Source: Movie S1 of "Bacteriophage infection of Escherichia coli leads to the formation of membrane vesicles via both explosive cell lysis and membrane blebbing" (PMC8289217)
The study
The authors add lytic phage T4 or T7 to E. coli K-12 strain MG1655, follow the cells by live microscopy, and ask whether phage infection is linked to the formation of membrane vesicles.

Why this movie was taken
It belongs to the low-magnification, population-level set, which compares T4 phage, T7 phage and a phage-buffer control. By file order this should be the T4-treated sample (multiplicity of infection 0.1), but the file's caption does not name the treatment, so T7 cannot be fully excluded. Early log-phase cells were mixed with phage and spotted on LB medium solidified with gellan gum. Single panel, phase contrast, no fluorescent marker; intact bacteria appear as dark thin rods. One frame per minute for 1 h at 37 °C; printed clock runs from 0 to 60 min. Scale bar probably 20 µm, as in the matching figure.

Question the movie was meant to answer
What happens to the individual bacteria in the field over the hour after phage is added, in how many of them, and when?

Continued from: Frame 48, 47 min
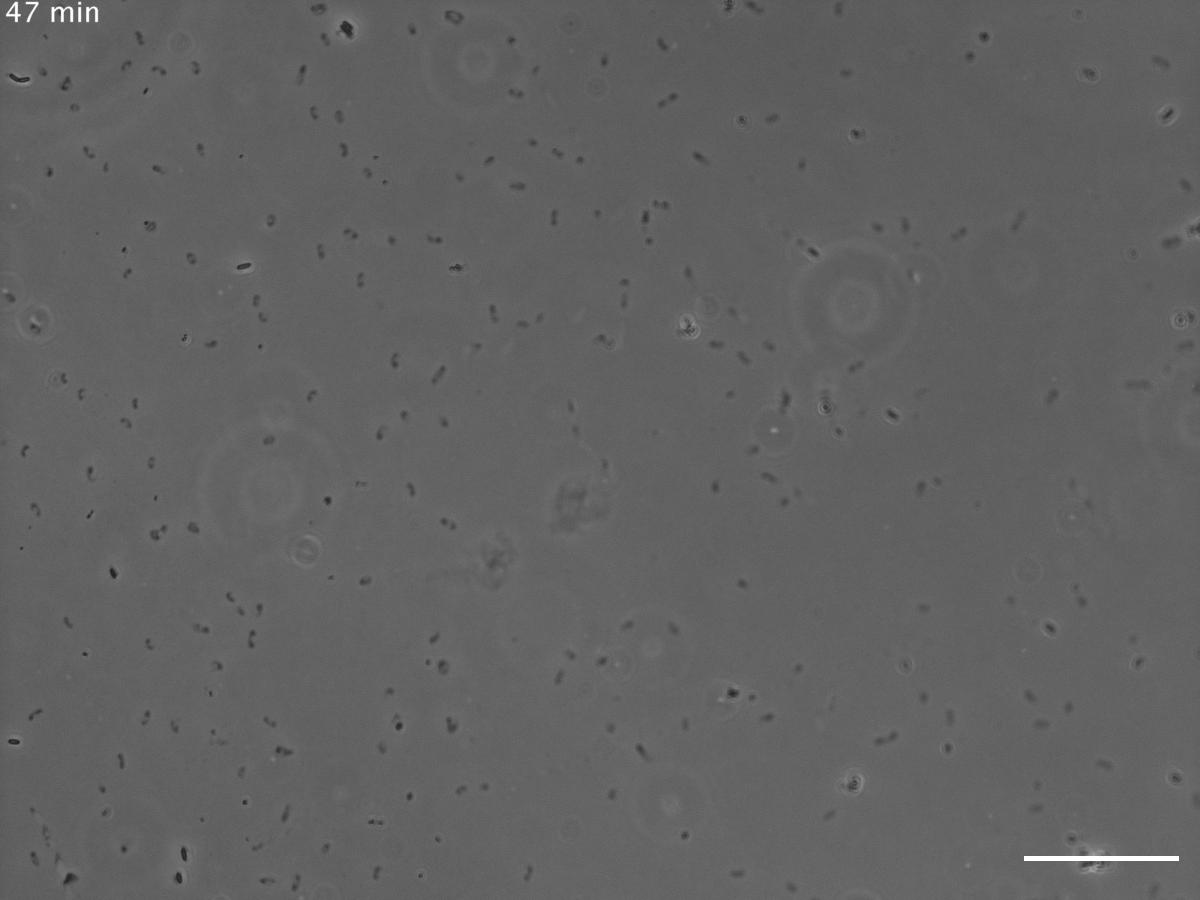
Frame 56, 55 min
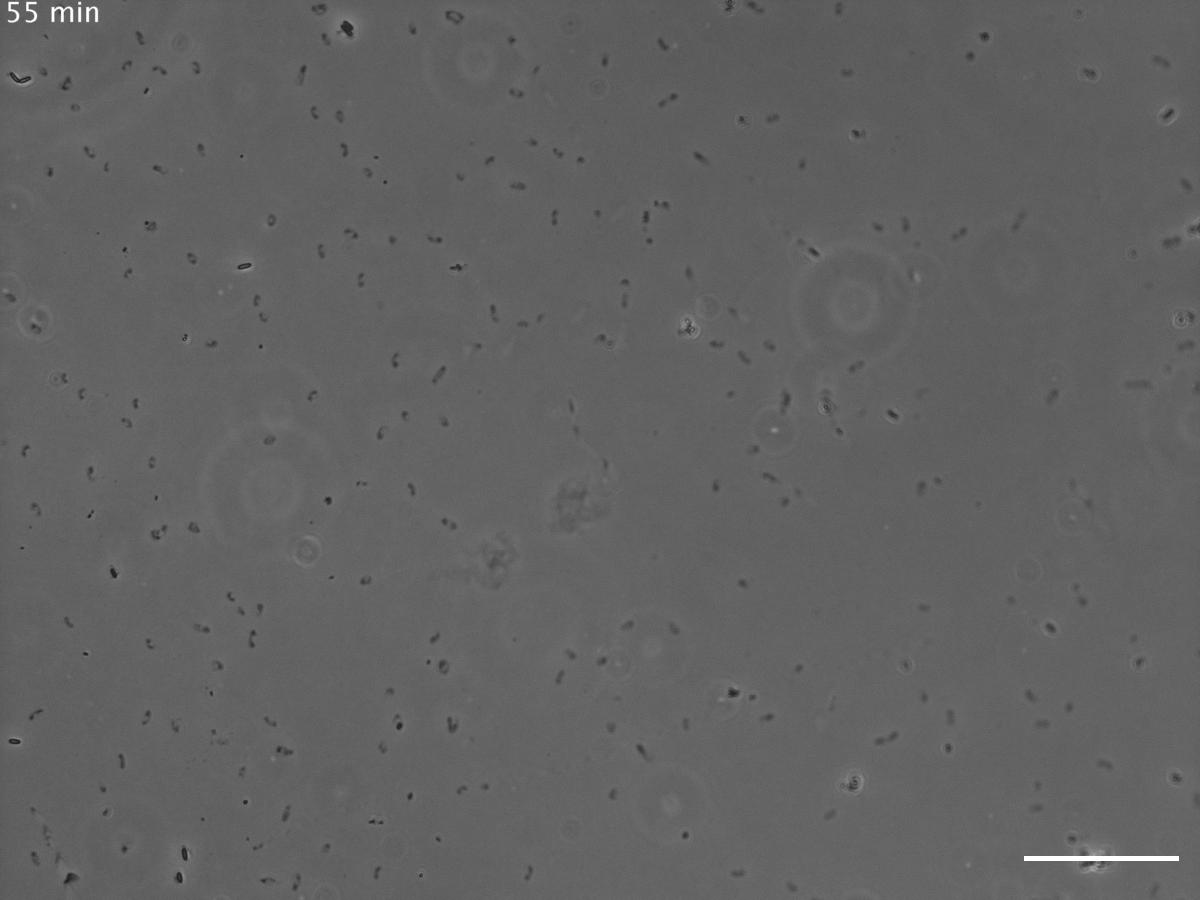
The pause in lysis has held for a second eight-minute interval, while the growing survivor moves on toward separating its daughters. I find no new burst among the roughly ten dense rods, and their paler centres with sharp outlines again fit a focus shift. At the risk seen between 31 and 39 min, more than half should have burst since 39 min, so the survivors probably differ from the cells of the main wave.

The growing cell is now about 2.1 times its starting length, with two straight arms set at a sharp angle at midcell. Its steady growth among many ghosts means it is either not meeting phage or not being productively infected by them; a resistant mutant or a cell lacking receptor could do this, and one such cell is not too many to be plausible. The rest do not clearly elongate or divide. They are unlikely to be susceptible cells waiting for phage, since most neighbours burst about half an hour ago, leaving time for another infection cycle. Lysis inhibition, which in other work can hold T4-infected cells for hours [PMC6832632], remains a good fit for them; stalled infection, dormancy or death would look the same here.

The ghosts are unchanged, so once lysis has emptied a cell, its remaining envelope is slow to disperse.

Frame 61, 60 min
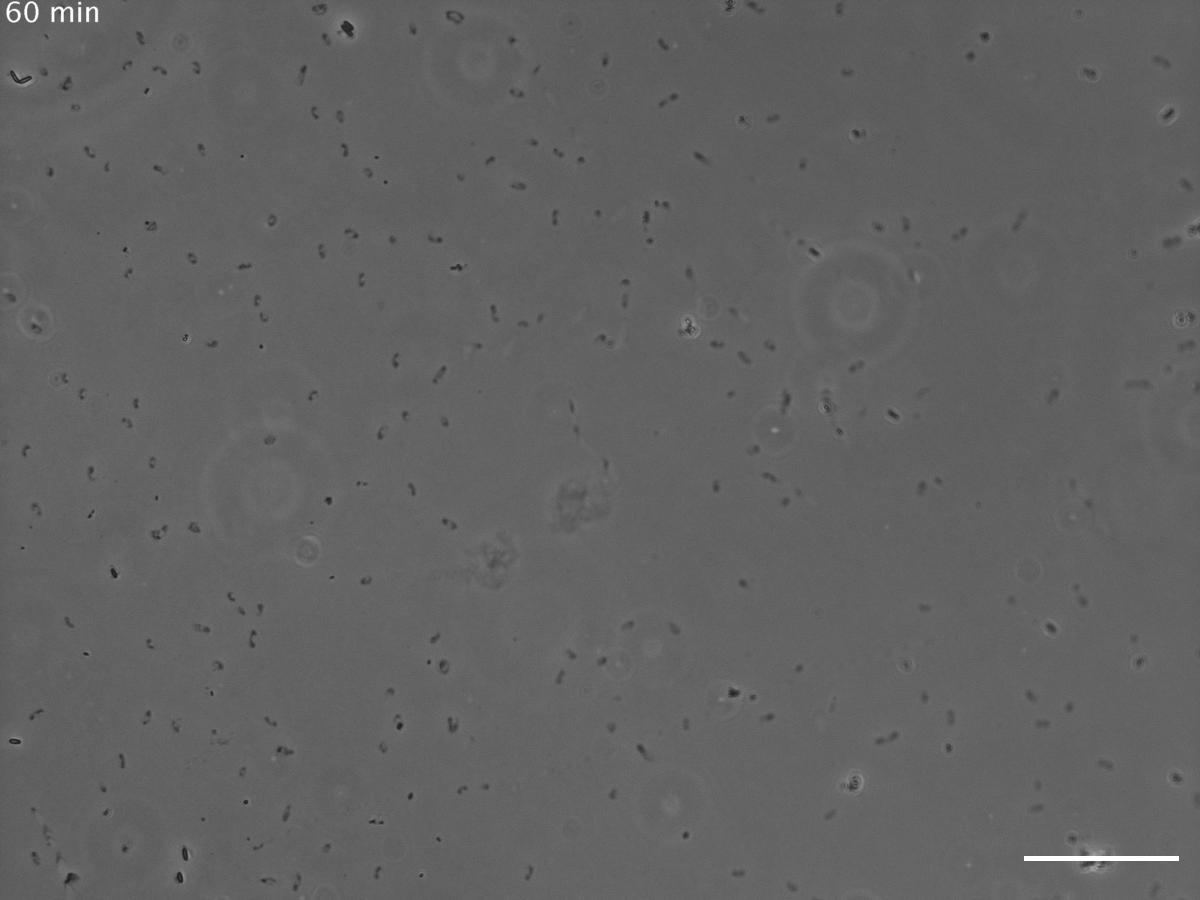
One of the holdouts has finally lysed, ending the pause of about 20 minutes: an isolated rod, still dense with a bright halo at 58 min, is a pale, slightly shrunken ghost at 59 min and stays so at 60 min. The other nine or so keep sharp outlines, and their ghost neighbours do not change, so this is not focus drift. The collapse within one frame resembles the earlier bursts, and the rod had kept its starting length for the whole hour, so it was probably carrying a productive infection whose holin triggered late.

The survivors are therefore at least two kinds. Some arrested rods can still burst: if this is T4, escape from lysis inhibition fits; a delayed or later-round infection also fits, including for T7. The rest of the arrested rods may be inhibited, stalled or dormant. In contrast, the growing cell now forms a sharp V, its two arms together more than twice its starting length, and is probably two daughters still joined at the pole.

Over the hour, more than nine-tenths of the cells lysed, mostly between 16 and 27 min, and only this one clearly began to found a microcolony. Vesicles remain unresolved at this magnification.

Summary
Lytic phage turns each host into a virion factory inside an intact envelope, then opens it. In T4 and T7, holin, endolysin and spanins do this in turn; the movie shows only the outcome, sudden loss of dense cytoplasm. Well over a hundred dense rods stayed intact until 9 min, when the first burst, but nearly all had already stopped elongating in the first frames. Roughly one in ten had lysed by 16 min, nearly half by 19 min, three quarters by 23 min and nine-tenths by 31 min. Most collapsed within about one frame, and neighbours were no more alike in lysis time than random pairs, so each cell seems to keep its own clock and no wave spread through the field. Bursts then became sparse, paused from 38 min, and one more cell lysed at 59 min. The ghosts stayed in place.

One rod behaved differently from the start. It was about a fifth longer at 16 min, one and a half times its starting length at 31 min and twice at 47 min, and formed a sharp V at midcell by 60 min, so it has probably been growing and dividing throughout. The other survivors, roughly ten or fewer, changed little, so lysis inhibition, stalled infection, dormancy or death remain possible for them.

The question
More than nine-tenths of the bacteria lysed during the hour, mostly between 16 and 27 min; a few stayed dense, and one of these grew. The movie answers what, how many and when clearly, though counts are approximate because of clumps and focus drift. Frames at 0, 16 and 31 min show the wave, 47 min the plateau, and 60 min the last ghost and the growing survivor. Cause is answered by comparison: in the companion movie that appears to be the buffer control, cells grow from the first minutes and form microcolonies without mass lysis, so phage is the likely cause here. The other phage-treated movie starts lysing at about 3 to 5 min and is half lysed by about 15 min. T7 has the shorter latent period in other work, so that one is probably T7 and this one T4, though the captions name neither. Vesicles are too small to identify, so this movie does not show whether lysis makes them.

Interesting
First, one cell grew steadily, at close to the pace of the apparent control, while its neighbours lysed. It may have escaped adsorption, lacked receptor transiently or been resistant. I am confident of the growth, but not of its cause. Longer imaging, then regrowth and rechallenge with phage, would separate heritable from temporary escape.

Second, many ghosts are bent or crescent-shaped, most visibly at 31 min, and keep that shape, while others are swollen. The wall may fail on one side, leaving the rest to hold the remnant together. The shape is clear in many cells, but the mechanism is a guess. High-magnification imaging with membrane and peptidoglycan labels, or cryo-electron tomography, would show the breach.

Third, infection was too early and widespread for one T4 round at a ratio of 0.1. Almost every cell had stopped growing by the first minutes although the pad supported growth of one cell, and lysis times show no local spread from the early bursts. Adsorption well before the clock at a higher effective dose, or a first round before imaging, could explain this. The mismatch is fairly secure, the reason open. Recording mixing time, titrating free phage and infecting with fluorescent phage at several doses would test it.

